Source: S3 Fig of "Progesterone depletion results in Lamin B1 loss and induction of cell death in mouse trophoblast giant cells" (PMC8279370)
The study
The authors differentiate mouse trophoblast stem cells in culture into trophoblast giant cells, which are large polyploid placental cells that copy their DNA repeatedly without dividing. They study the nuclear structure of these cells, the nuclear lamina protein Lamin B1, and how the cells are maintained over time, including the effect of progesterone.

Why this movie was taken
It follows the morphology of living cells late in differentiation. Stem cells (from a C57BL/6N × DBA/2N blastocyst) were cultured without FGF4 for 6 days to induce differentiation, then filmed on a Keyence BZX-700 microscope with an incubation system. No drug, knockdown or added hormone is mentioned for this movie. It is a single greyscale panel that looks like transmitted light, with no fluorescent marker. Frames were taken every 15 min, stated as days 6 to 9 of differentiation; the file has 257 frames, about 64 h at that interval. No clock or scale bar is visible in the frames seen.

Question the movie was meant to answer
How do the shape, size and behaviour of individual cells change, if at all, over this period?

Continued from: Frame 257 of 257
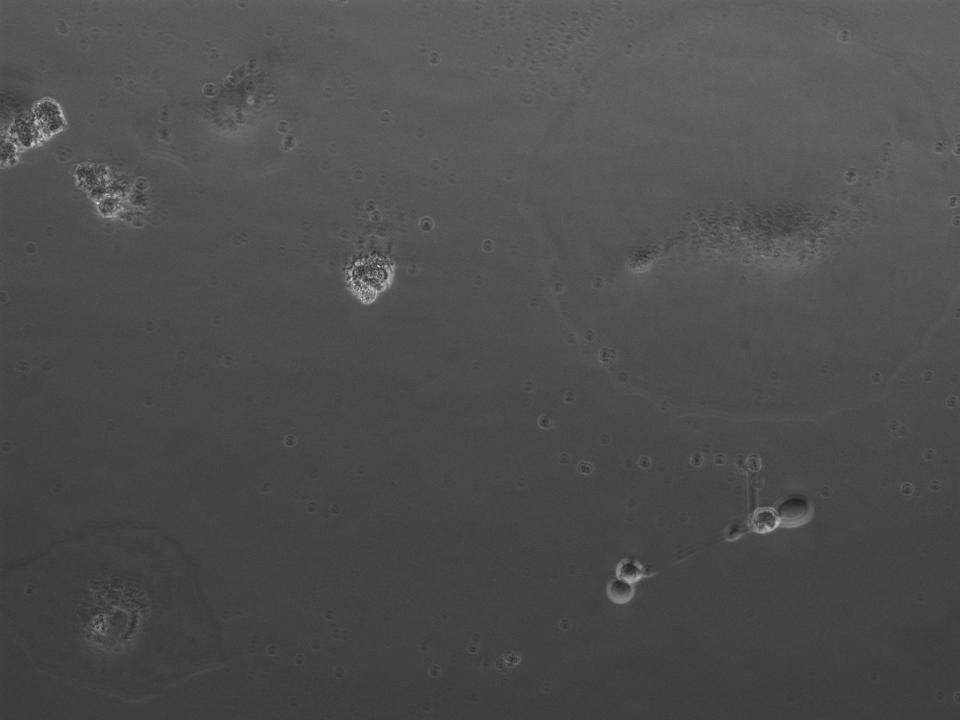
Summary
Trophoblast giant cells stay extremely thin and widely spread, probably by balancing actomyosin tension against adhesion to the substrate, while granules collar the nucleus. Over 64 hours they remodel continually. By 21 hours, angular central and right-hand cells have rounded. The lowest cell migrates out of the field, and its tail thins to a strand and separates between 25 and 26 hours, leaving a probable cytoplast that swells at both ends in the last two hours.

Losses are abrupt. Seven cells collapse in view: one at the upper left at about 1.25 hours, a newcomer near the upper-left corner at 10.5 hours, one below the first remnant at 13.5 hours, one at the top at 22.5 hours, another at the upper left at 26 hours, the central cell at 34 hours and the small migrating cell at about 60 hours. An eighth is possible at the left edge near 37 hours. Each change from spread sheet to compact mass takes no more than one 15-minute interval, although the cell lost at 26 hours contracts for about four hours beforehand and the migrating cell for about one. None respreads, so death is likely. A surviving upper-left cell contracts to a spindle by 54 hours but broadens again by 64. The right-hand cell persists and widens while its granules repeatedly rearrange. No cell visibly divides.

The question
The movie answers partly. Individual shape and behaviour change clearly: outlines round (frames 1, 85), tails retract and separate (85–120), and spread cells become compact remnants (central cell, frames 137 and 138). Size has no single trend. The right-hand cell becomes about 30% wider from frame 85 to 257, roughly two-thirds more spread area, and slightly overruns the field by then. The central cell's spread area at 120 is about a quarter smaller than at 85, before it collapses. The lower-left cell survives with modest changes.

Spread area is not volume, and ploidy and nuclear lamina are invisible. In other work these cells resist apoptosis induced by DNA damage (PMC4029599), and nothing here shows what triggers collapse. With few cells, some leaving the field, and no comparison, the movie cannot show how common collapse is, whether differentiation age or imaging causes it, or what progesterone does.

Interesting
1. The severed tail persists about 38 hours with no evident nucleus; its cytoplasm runs to the far tip, spreads a fan, beads and finally swells. It may be a cytoplast with its own cytoskeletal activity. I am moderately sure; the dense spindle along its upper rim in frame 1 looks like the cell's own margin but could be a separate slender cell. DNA and membrane dyes with live actin imaging would test this.

2. The right-hand cell's granules change from an irregular cluster to a column, diagonal band, compact mass and nearly level band while its margin stays spread. Organelle positioning may be partly independent of cell shape. The rearrangement is certain, its mechanism a guess. Lysosome, lipid and microtubule labels, with brief nocodazole treatment, would help.

3. The migrating cell reaches a dead remnant, moves it, then collapses against it. This could be traction, attempted engulfment or harmful contact, but one case may be coincidence, so confidence is low. Labelled corpses or inert beads, with a phagosome pH reporter and a death dye, could separate these.

